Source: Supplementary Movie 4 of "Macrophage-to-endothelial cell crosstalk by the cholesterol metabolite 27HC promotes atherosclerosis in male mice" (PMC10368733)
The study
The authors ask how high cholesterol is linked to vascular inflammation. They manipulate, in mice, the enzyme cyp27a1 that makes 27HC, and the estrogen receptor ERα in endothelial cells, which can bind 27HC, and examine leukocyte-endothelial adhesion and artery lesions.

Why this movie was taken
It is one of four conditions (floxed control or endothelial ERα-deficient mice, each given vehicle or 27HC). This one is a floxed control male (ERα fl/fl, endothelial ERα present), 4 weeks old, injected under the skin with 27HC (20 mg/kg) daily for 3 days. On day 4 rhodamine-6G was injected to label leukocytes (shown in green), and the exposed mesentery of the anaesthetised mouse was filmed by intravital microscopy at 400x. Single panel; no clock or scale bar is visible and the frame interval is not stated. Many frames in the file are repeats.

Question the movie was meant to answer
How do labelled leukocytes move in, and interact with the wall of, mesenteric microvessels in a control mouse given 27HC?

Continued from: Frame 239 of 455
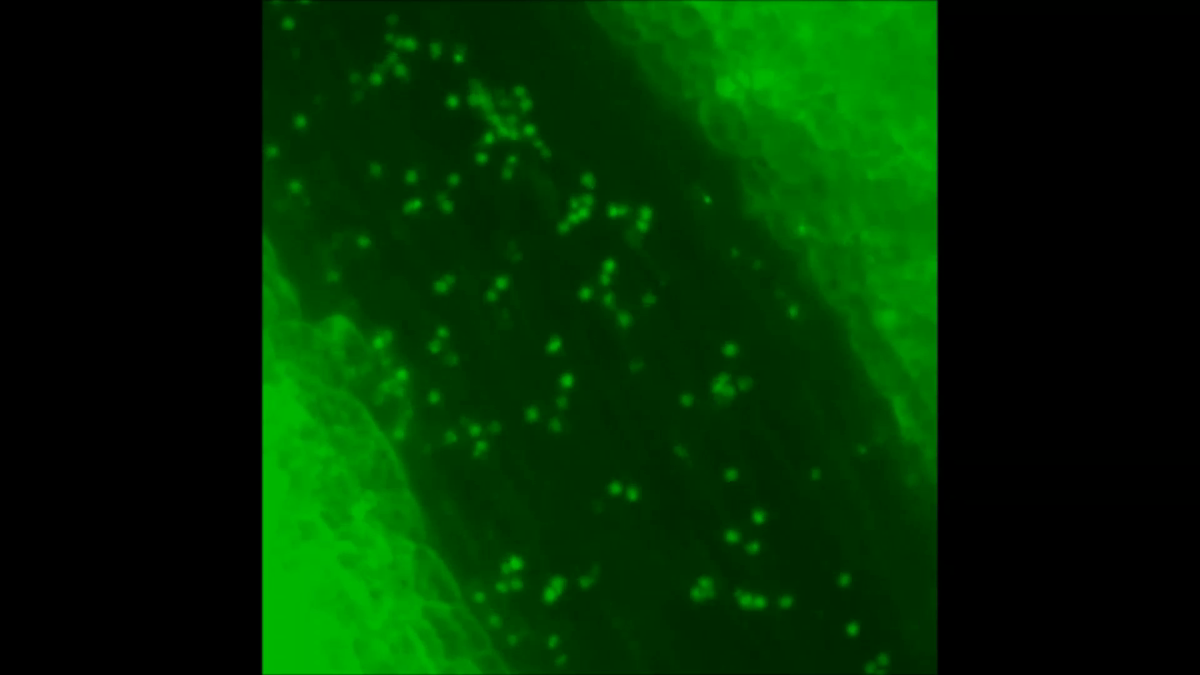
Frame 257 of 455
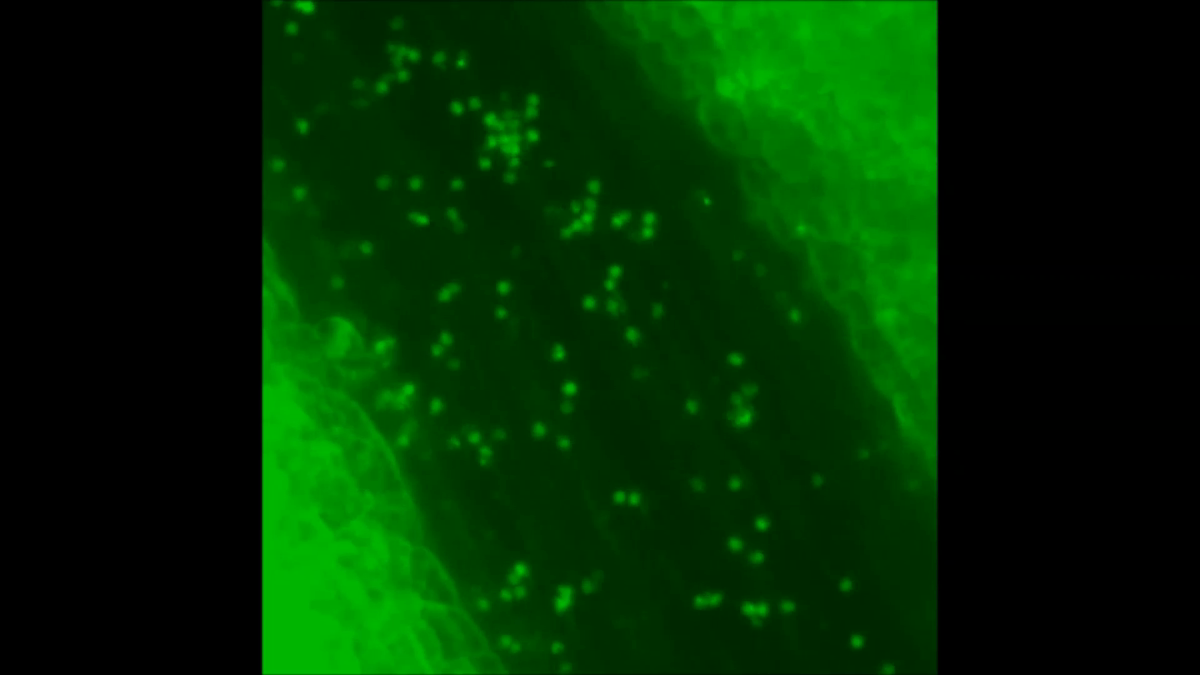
The dense upstream cluster packs tighter because leukocytes already on the wall lurch into it. The smear left open in the last note runs from the knot at the cluster's rear into its core. Within a few frames the bright knot cells are gone, leaving one fainter cell, and separate bright cells sit about two diameters or more farther downstream, then creep with the rest. The knot loses about as much signal as the core gains, so this is mainly a transfer between attached cells rather than capture from the stream, although an extra arrival could be hidden in the crowd. Neighbours creep meanwhile, so local bond failure, with cells held by the crowd ahead, probably explains it better than a flow surge.

Farther down, a streak reaches an irregular clump beside a companion. The clump then blurs and jumps about a diameter, its bright members swinging past the companion to cover about two in all, while other nearby leukocytes make about half of one. A collision may have helped break bonds. A faint, probably out-of-focus leukocyte creeps, lurches more than a diameter between sampled frames, then creeps again.

Elsewhere, front cells pull away from slower partners. New leukocytes enter upstream, and even the slowest cells on the vessel face edge forward, so I still see no clear firm arrest.

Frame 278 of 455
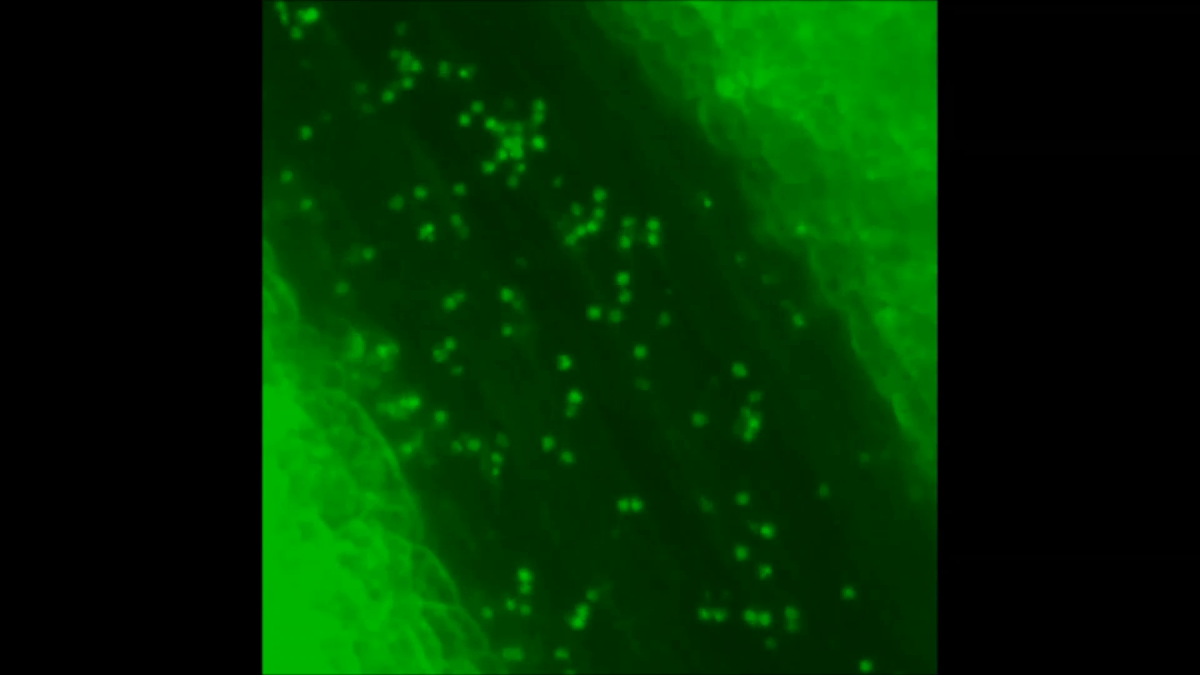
Rolling goes on slowly, with most leukocytes advancing about half a diameter. Passing cells do not always stay: at the front of the dense upstream cluster an extra leukocyte-like signal appears, stretches downstream into a short smear, and is gone a few frames later. It was probably a brief tether with too few selectin bonds to hold it, though overlap with a fast cell in the stream could look similar. The cluster itself keeps its members and creeps as a unit, so it remains jammed.

Near the mid-vessel foursome, a faint elongated signal likewise moves toward the lone leukocyte ahead and does not settle there, suggesting a fast or skipping roller. Two close pairs upstream swing to line up with the flow, consistent with partners rolling at unequal speeds.

Downstream, one leukocyte covers about one and a half diameters while its neighbour makes half of one, and another has gained a close companion in the latest frame, too recent to call capture. I see no new clear arrest.

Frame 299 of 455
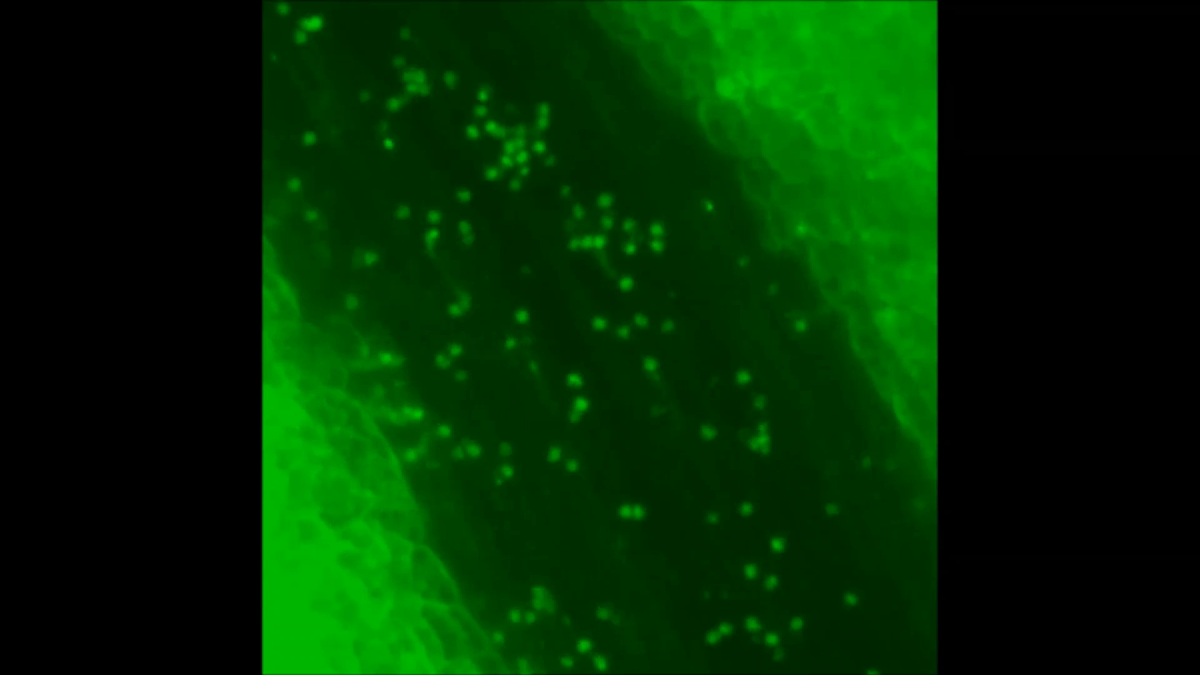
Leukocytes continue to leave and rejoin groups as they roll. Downstream near the fat, the irregular clump comes apart early, its cells stretching out along the flow and then rolling separately, so they were not firmly bound together. In mid-vessel, one leukocyte breaks from a partner that creeps about a third of a diameter, covers nearly two diameters, most of it in one early lurch, then slows among the cells ahead. Weaker or fewer selectin bonds probably explain this better than flow.

Upstream, another cell rolls about one and a half diameters into the rear of the dense cluster, whose members mostly inch along.

The companion just gained by a downstream leukocyte is gone within a few frames, favouring a failed tether or a passing cell. Late smears in the stream, and an irregular signal beside a pair near the fat, are too brief to call capture. I still see no clear arrest on the vessel face.

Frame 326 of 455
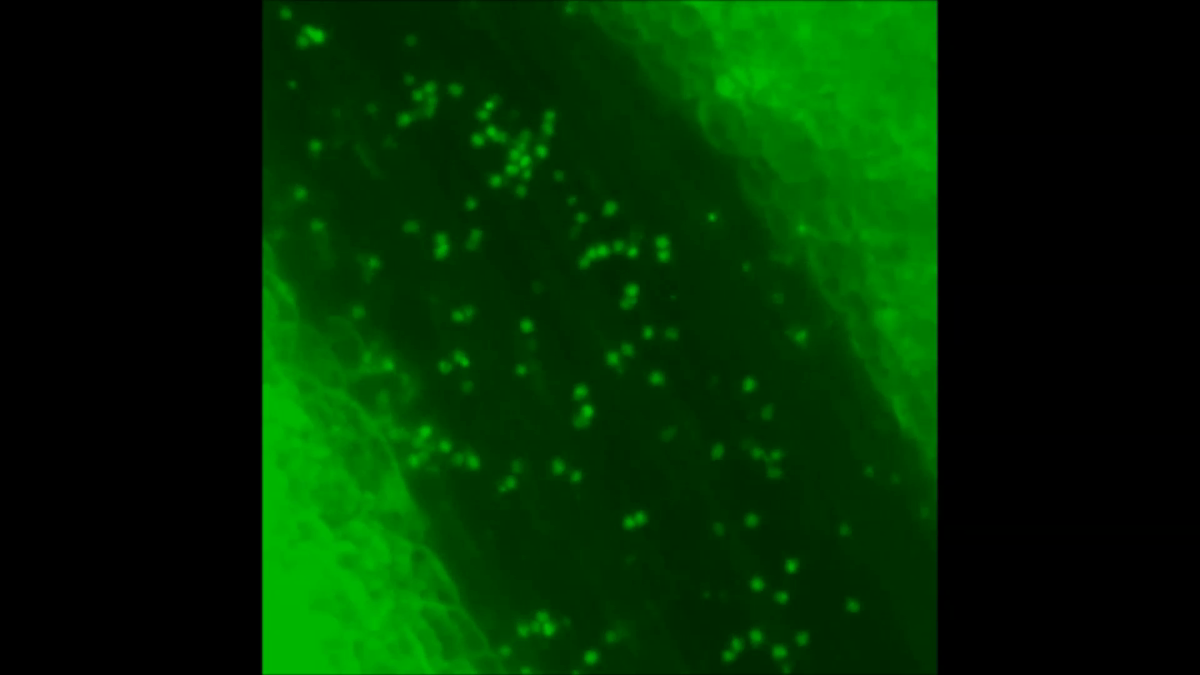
The vessel wall has probably captured another leukocyte, with an attached cell apparently helping. A streak points from the crowded mid-vessel row toward the lone leukocyte ahead of it; within a few frames a second round cell sits beside the lone one, then stays, creeping along and finally swinging into line with the flow. The row has not visibly lost a member, so the newcomer probably came from the stream, through tethering to the endothelium, the resident leukocyte, or both. L-selectin and PSGL-1 support such leukocyte-leukocyte capture elsewhere. By contrast, a bright compact cell upstream gives way to a streak and is gone, probably a failed tether.

Behind the new pair, a trailing leukocyte rolls into the row, which now bends into an arc as its members advance unequally. Just downstream, one cell covers about two diameters while its neighbour makes about one. The slowest wall leukocytes still advance about half a diameter, so rolling with turnover continues without clear arrest.

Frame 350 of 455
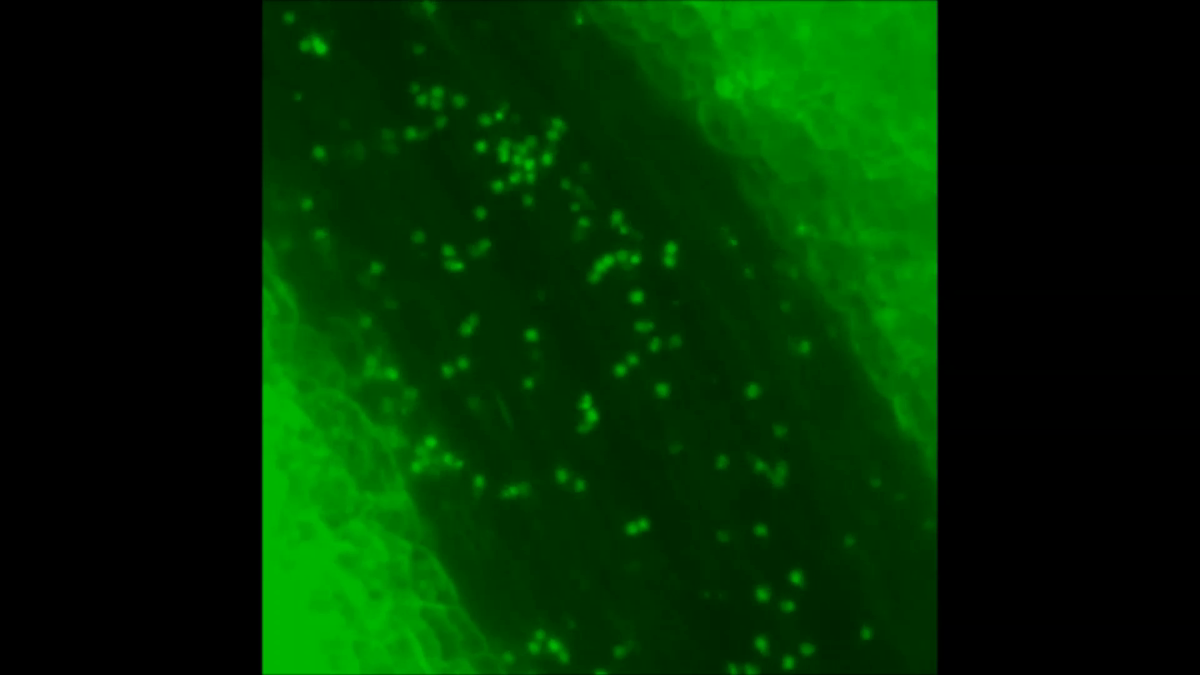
The vessel wall again both captures leukocytes and fails to hold them. At the upstream side of the arc-shaped row, a streak points toward a lone leukocyte; soon afterward a second cell sits beside it, persists and creeps downstream. A stream-borne cell was probably tethered there, by the endothelium, the resident leukocyte or both, although contact itself is not visible. Across mid-channel from the arc, toward the fat border where leukocytes crowd, a fast smear reaches a rolling pair, then a streak leaves downstream and only two cells remain. That was probably a glancing contact or failed tether, though a cell passing at another depth, or a swap, is possible. The pair also turns, from lying across the flow to a steeper angle.

Just downstream of the arc, one pair opens because its front leukocyte advances nearly two diameters while its partner makes about half of one. The arc itself stays jammed. The slowest leukocytes on the vessel face still move almost half a diameter, so clear arrest remains absent.

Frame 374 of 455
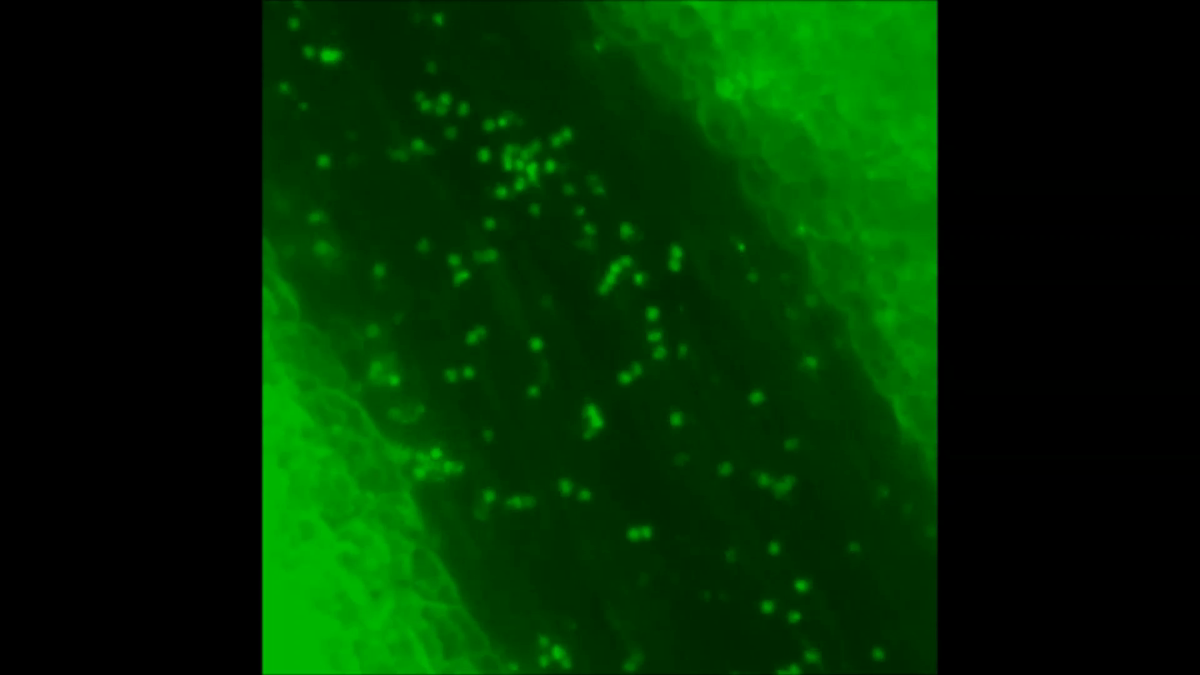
The vessel wall lets one jam begin to unload while another forms. The leading leukocyte of the arc rolls just over one diameter and separates, while the remaining cells inch forward as a straighter row. Just downstream, a lone cell covers about one and a half diameters and closes on two slower leukocytes, making a three-cell column. Another nearby advances about two diameters, faster in the first half and slower afterward, while the pair beside it makes less than one. This again points to unequal bonds, probably selectin-mediated, rather than a change in flow.

Capture can be brief. The companion I thought had tethered upstream of the arc blurs away from its partner within a few frames; a small round signal then shows beside the arc's leading cell, turns diffuse, and a streak runs off downstream. The companion probably let go, touched the arc's front and returned to the stream, though the signals could be different cells. A second smear passes along the arc to the lone cell below and also does not stay.

The dense cluster creeps about half a diameter, and one close pair only about a third. The spot at the opposite fat-lined margin stays fixed, but on the vessel face I still see no clear arrest.

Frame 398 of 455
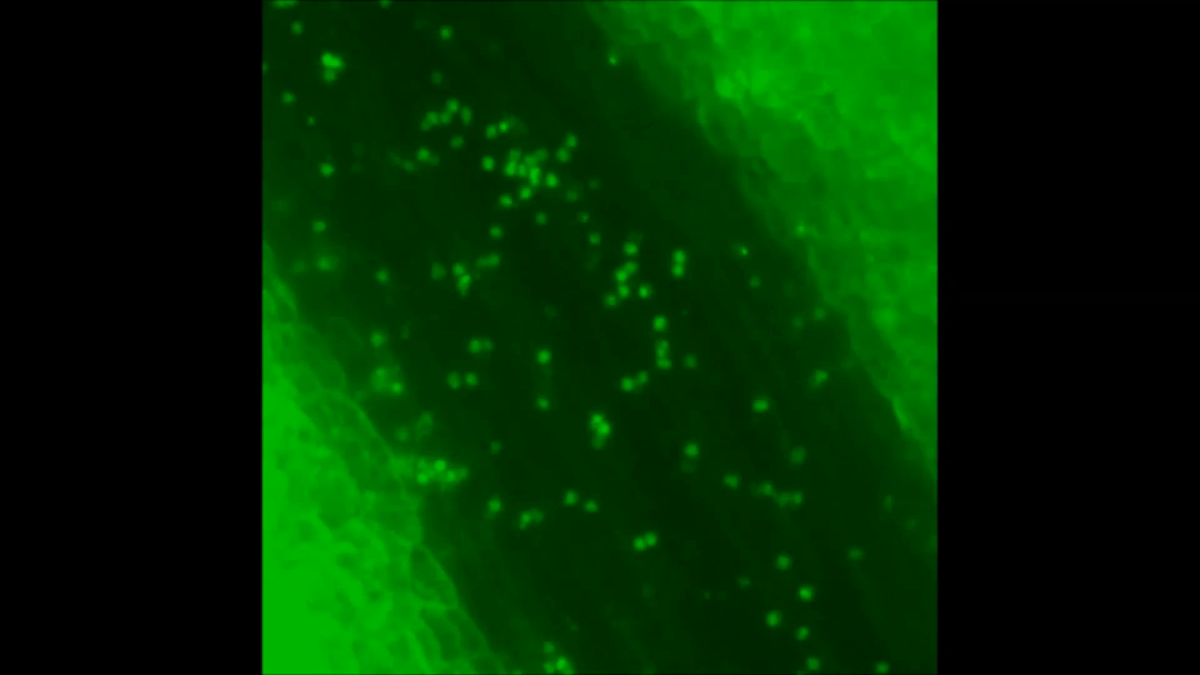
The jams keep exchanging members, and the straightened mid-vessel row now breaks from within. Over most of the interval its cells creep together; then, in the last few frames, one slips downstream out of line by more than half a diameter, while the cell at the row's end hardly moves. Loss of a few of that cell's own bonds, probably selectin-mediated, fits better than a surge of flow. Behind, a trailing leukocyte rolls just over one diameter toward the row.

Upstream, a lagging leukocyte creeps, then catches a bright doublet late and forms a compact trio. A fainter cell advances steadily by almost two diameters to sit beside a slower pair. The three-cell column just formed tightens but holds. Near the fat, a dim crescent resolves into two faint bodies, probably out-of-focus leukocytes separating.

New cells enter upstream. The slowest wall cells still advance about a third of a diameter, so firm arrest remains undemonstrated.

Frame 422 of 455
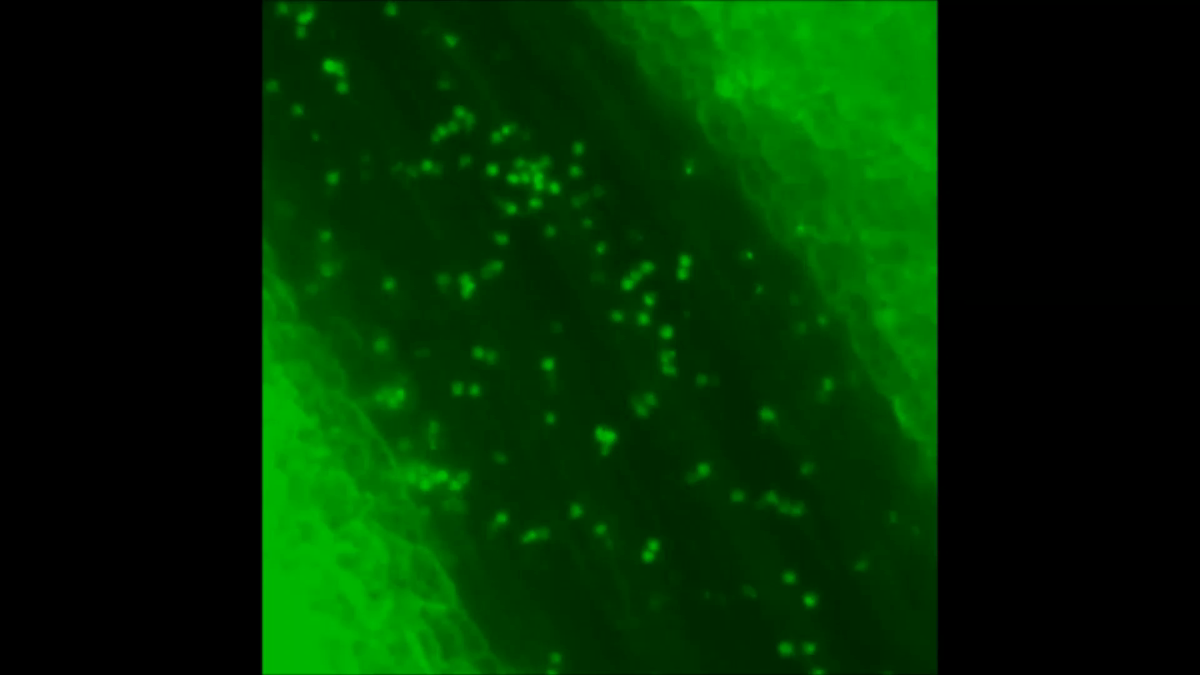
The wall makes contact with a leukocyte but does not keep it. Mid-vessel, a streak comes down past a lone attached leukocyte, and a small irregular signal then lies against the next attached cell. Over several frames it shifts from that cell's upstream side to its downstream side, pulls away and is gone, leaving the resident almost in place. While in contact it moved far more slowly than the streaks in the stream, so it was probably a transient tether, though a cell passing at another depth is possible. A faint haze just downstream of the first cell stays throughout, so it is not part of this visitor.

In the broken row, one leukocyte lurches late past the cell beside it, and the rearmost speeds up to join two slower cells in a new diagonal line. Just downstream, a pair jumps together by about a diameter in the last few frames, blurring and turning, while the adjacent column only creeps. Each lurch is local, so bond failure fits better than a flow surge; the paired jump hints that touching leukocytes sometimes hold together.

The compact upstream trio loosens again. The dense cluster still creeps half a diameter, without clear arrest.

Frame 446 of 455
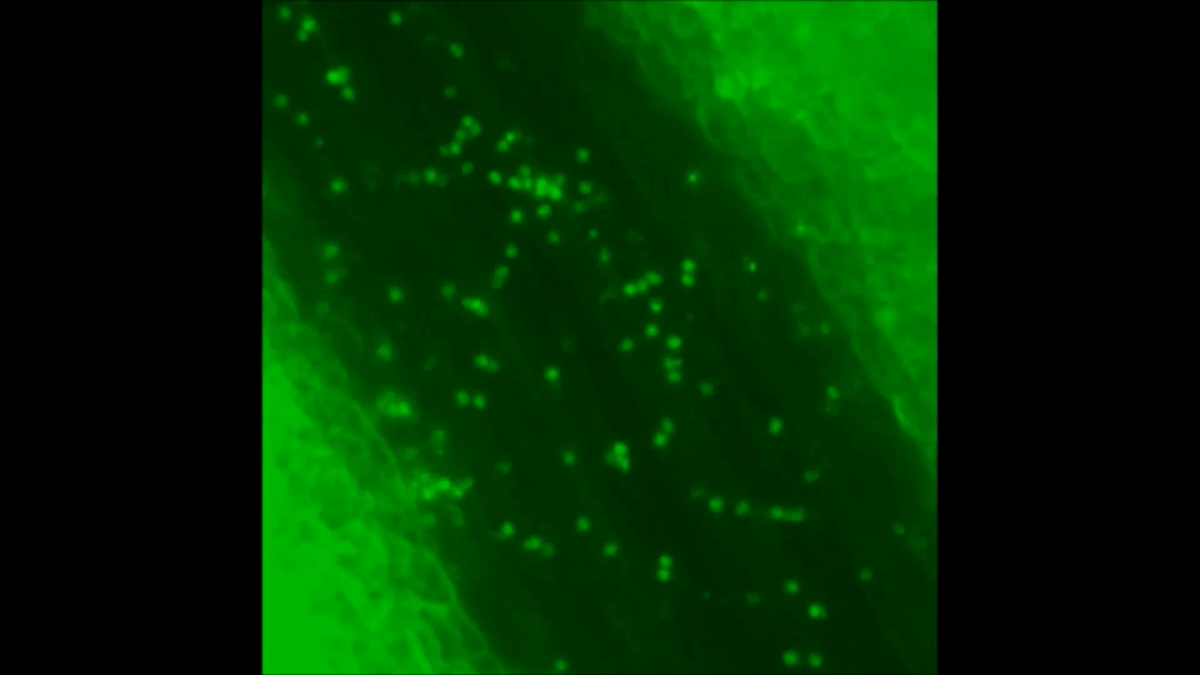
Touching leukocytes can roll as a unit, which strengthens the hint from the last note. The pair that jumped together mid-vessel stays paired, advances another two diameters and swings into line with the flow. Beside it, a compact trio turns from side-by-side to a more lengthwise arrangement over about one and a half diameters without losing a member. Mutual adhesion, possibly through L-selectin and PSGL-1, could hold such groups, but similar wall bonding could also keep them together.

Single cells still slip independently. One leukocyte creeps, lurches over a diameter, slows, then moves again, covering more than two diameters while the cell upstream makes about half of one. Downstream, a bright leukocyte pulls ahead of its faint companion, mostly in a late lurch, and joins a slower row lying obliquely across the flow.

The dense cluster remains jammed, and even the slowest wall-face cells inch forward, without clear firm arrest.

